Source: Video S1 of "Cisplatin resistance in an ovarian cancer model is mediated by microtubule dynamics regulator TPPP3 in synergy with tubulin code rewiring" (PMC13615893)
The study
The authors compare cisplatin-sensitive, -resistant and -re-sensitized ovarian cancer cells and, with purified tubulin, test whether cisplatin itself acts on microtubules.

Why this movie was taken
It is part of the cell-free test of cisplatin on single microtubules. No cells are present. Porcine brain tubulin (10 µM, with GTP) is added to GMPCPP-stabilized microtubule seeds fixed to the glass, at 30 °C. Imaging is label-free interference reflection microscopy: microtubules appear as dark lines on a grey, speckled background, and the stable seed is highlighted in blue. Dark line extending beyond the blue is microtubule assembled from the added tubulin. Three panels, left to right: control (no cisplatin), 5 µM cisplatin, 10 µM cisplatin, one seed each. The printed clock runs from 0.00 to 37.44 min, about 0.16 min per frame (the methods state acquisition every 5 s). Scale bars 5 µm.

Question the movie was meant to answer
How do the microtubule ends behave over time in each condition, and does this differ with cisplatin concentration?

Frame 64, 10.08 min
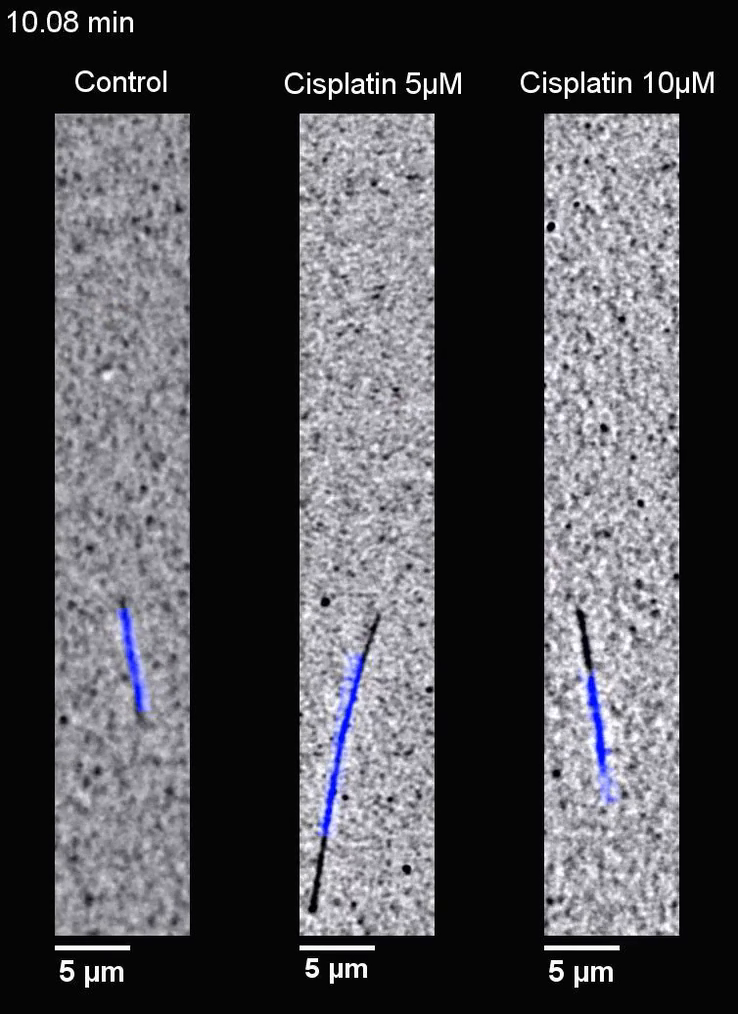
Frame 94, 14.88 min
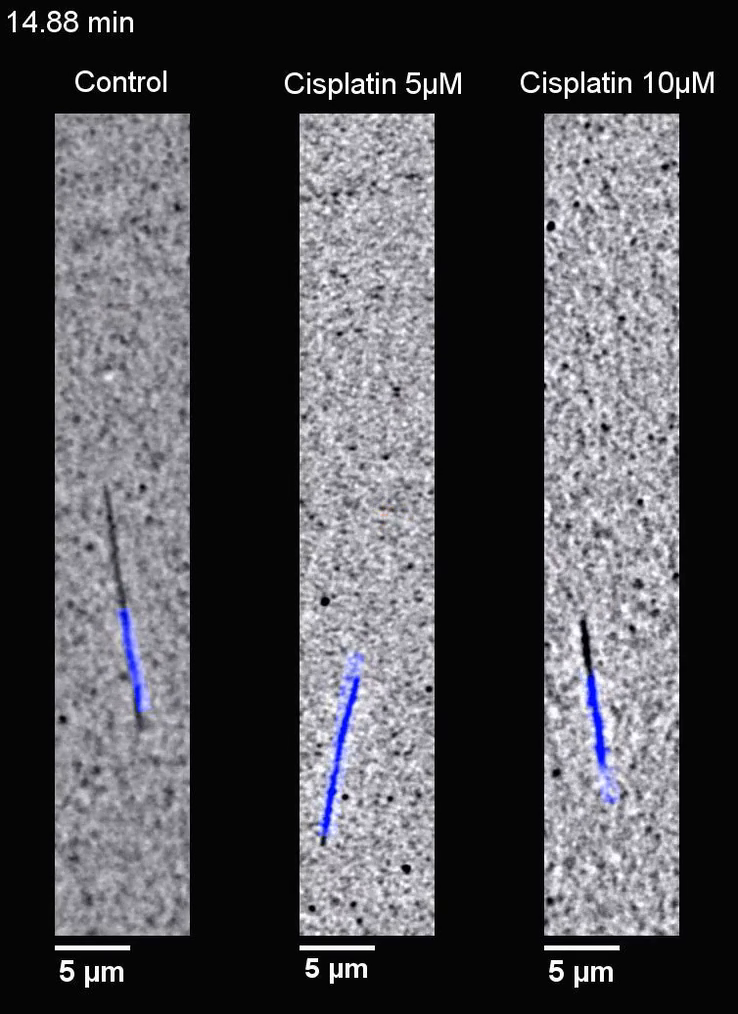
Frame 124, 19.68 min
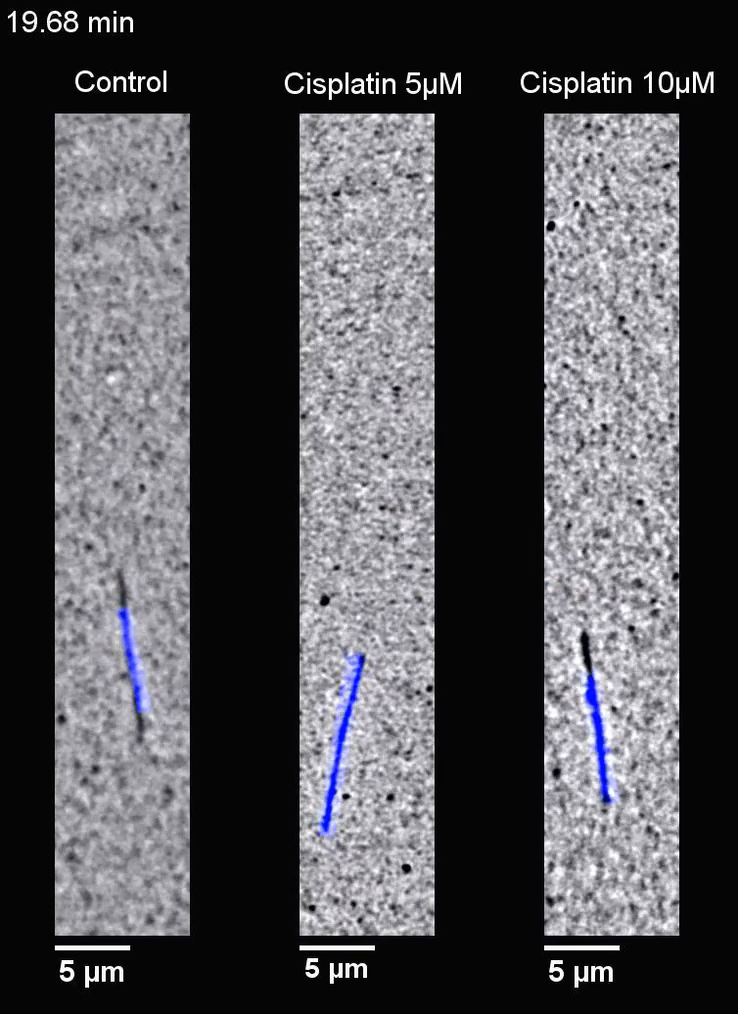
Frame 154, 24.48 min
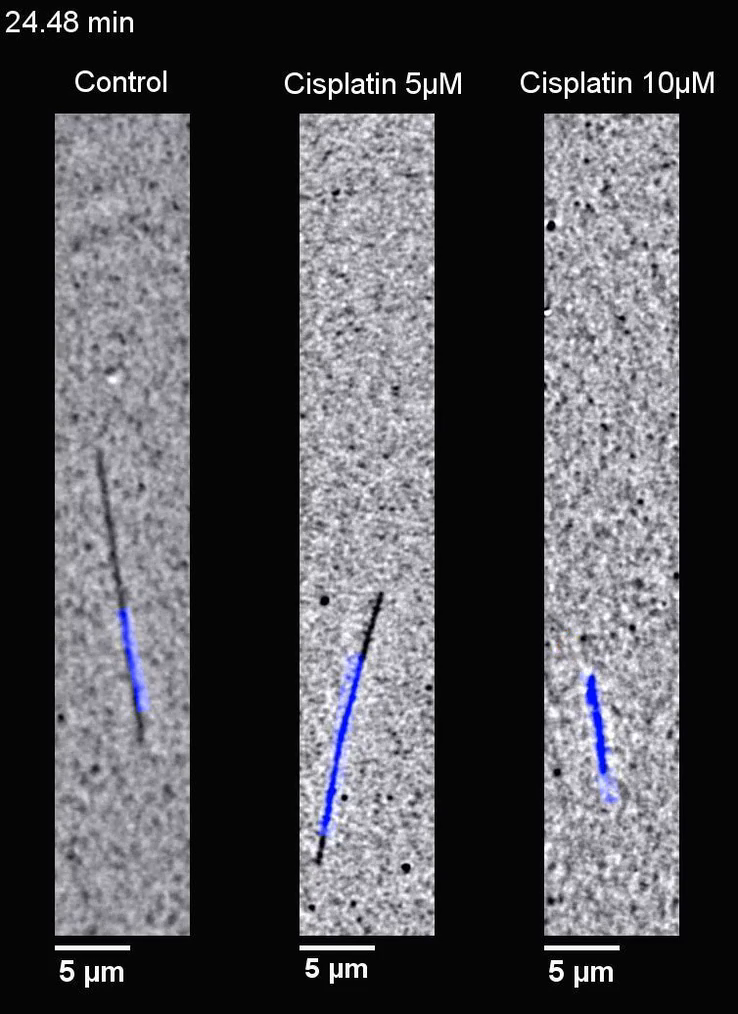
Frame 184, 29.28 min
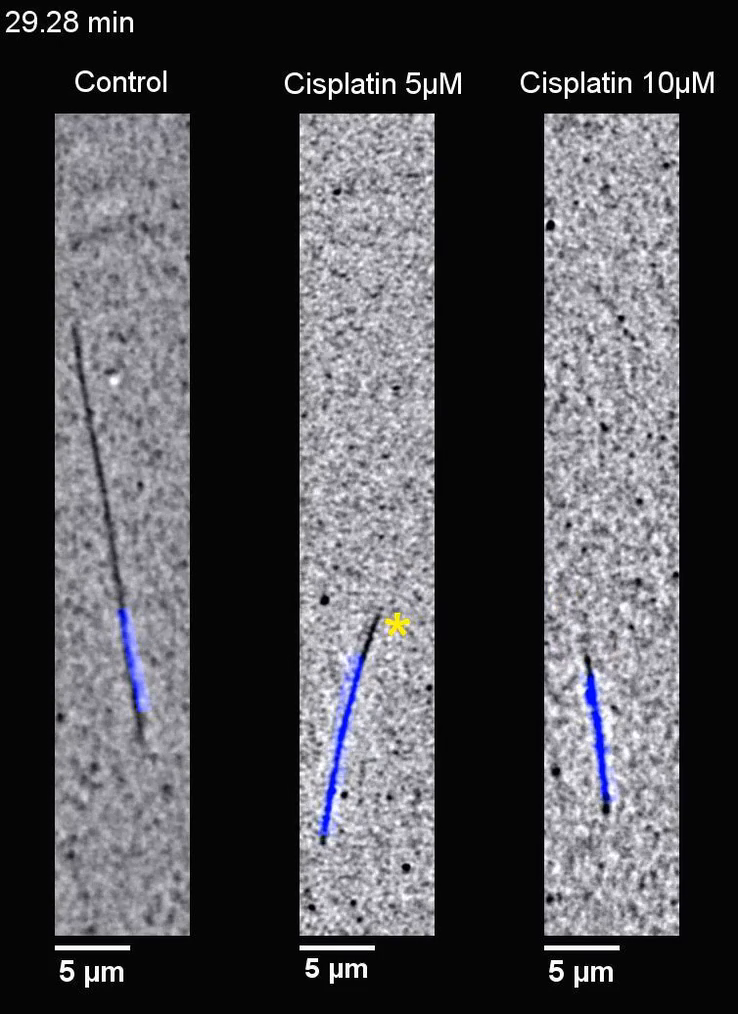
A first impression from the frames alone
Cisplatin-treated plus ends undergo catastrophe more often although they regrow at near-control speed. Seen: 4 catastrophes in control, 8 at 5 µM and 10 at 10 µM over similar total growth time. Regrowth starts within about half a minute, and some 10 µM phases reach about 2 µm/min, as fast as control. Known: slower tubulin addition usually raises catastrophe frequency, so more catastrophes at nearly unchanged speed point to a less durable GTP cap or weaker lattice contacts rather than tubulin depletion. Inference: cisplatin, usually regarded as a DNA-damaging drug, may act directly on the growing end. Limits: one microtubule per condition, overlapping lifetimes, and one 10 µM event is a stub under 0.5 µm.

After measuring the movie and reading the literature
Cisplatin makes microtubule tips collapse more often
In cell-free tests, all four filmed microtubules growing with cisplatin alone collapsed more often than untreated ones, which is the main point the authors already make with many more microtubules.

Single microtubules grow from fixed seeds, collapse and regrow. What counts against the finding comes first. In this movie there is one microtubule per dose, and 4, 8 and 10 plus-end collapses are not significantly different on their own (p about 0.17). Regrowth is prompt but not at control speed: mean rates are 1.76, 1.53 and 1.30 µm/min at 0, 5 and 10 µM. From this movie alone, slower growth could explain part of the extra collapse.

The collapses themselves are real. Kymographs with the printed marks masked show clear sawtooth traces, 0.11, 0.23 and 0.29 collapses per minute of growth. The events are those the authors mark with asterisks; one is a half-micrometre stub.

The paper's other movies supply a better test. Collapse is raised in 4 of 4 microtubules filmed with cisplatin alone, against three distinct untreated ones: in Video S3, sensitive tubulin goes from 3 to 18 (p=0.002), and resistant tubulin from 3 (in Video S2) to 19 (p=0.0003). There growth is not slower with the drug: 0.65 against 0.96 and 0.59 against 0.68 µm/min. So slow growth is not needed for more collapse. One microtubule with cisplatin plus TPPP3 collapsed only 4 times.

The source paper makes this point with many seeds: catastrophe up 58% and 79%, growth up 27% and 35% at 5 and 10 µM, and about 2.8-fold more catastrophe at matched growth. It reports steeper EB1 comet decay as evidence of faster GTP-cap loss. The first reader's inference of a less durable cap is therefore the authors' conclusion. The alternative of weaker lattice contacts, and the chemical target, remain untested. Video S1 does not show the published growth increase; seed choice is the simplest guess, untested.

Left over is the other end. Minus-end collapses do not rise in 3 of 4 cisplatin-only microtubules but do in the fourth, about 3 to 7, and the authors' 10 µM example collapses often at both ends. A plus-end bias is possible (15:15 to 55:23, p=0.07) and would fit the stronger effect of GDP-tubulin at plus ends. Minus-end sparing is not supported. The finding as stated is already published.

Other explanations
1. Slower tubulin addition or tubulin depletion. For: Video S1 treated ends grow 13-26% slower. Against: Video S3 growth is not slower, and catastrophe remains raised at matched growth. About 5%.
2. Chance or choice of example seed. For: Video S1 counts alone p=0.17, and its growth order is opposite to the published means. Against: 4 of 4 microtubules and the multi-seed data. Plausible for the exact size and for the slow growth in S1 (about 30%); for the direction of catastrophe under 5%.
3. Poisoned tips or weaker lattice contacts rather than faster hydrolysis. For: also gives catastrophe uncoupled from growth. Against: does not directly predict the EB1 decay change. No test here separates them. About 20%.
4. Annotation or display artefact. For: one 0.5 µm stub; counts equal the authors' marks. Against: sawtooth drops persist after masking asterisks. Under 2%.

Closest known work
PMC13615893 (source, opened): nearest. Same observation and interpretation with many seeds, five doses and growth-matched controls; differs in finding faster growth. Nothing in the stated finding is left as new; only the end comparison is unquantified there, as far as read.
PMC7018511 (opened at passages): hydrolysis speed sets cap length and stability, shown with tubulin mutants; no cisplatin.
PMC10945504 (opened at passages): GDP-tubulin slows plus ends more than minus ends; bears on the end difference; no drug.
PMC3921467 (abstract only): extra lattice seams raise catastrophe at both ends at similar growth rate; different cause.
Older bulk cisplatin-tubulin assays: seen only through the source's discussion, not opened.

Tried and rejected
Narrow straight-line kymographs cut off curved tips; replaced. A wrong printed clock was rejected: 37-45 min clocks fit the stated 40-50 min acquisitions, so the movie probably shows every second frame (inference). Repeated frames: none. Tubulin depletion: contradicted by matched-growth data and Video S3 growth. Full minus-end sparing: dropped after the resistant pair and Fig S5A. Video S3 rates first came out wrong because the scale bar was misread; corrected to 14.8 px per µm. Automatic control minus-end counting fails near frames 25-57.

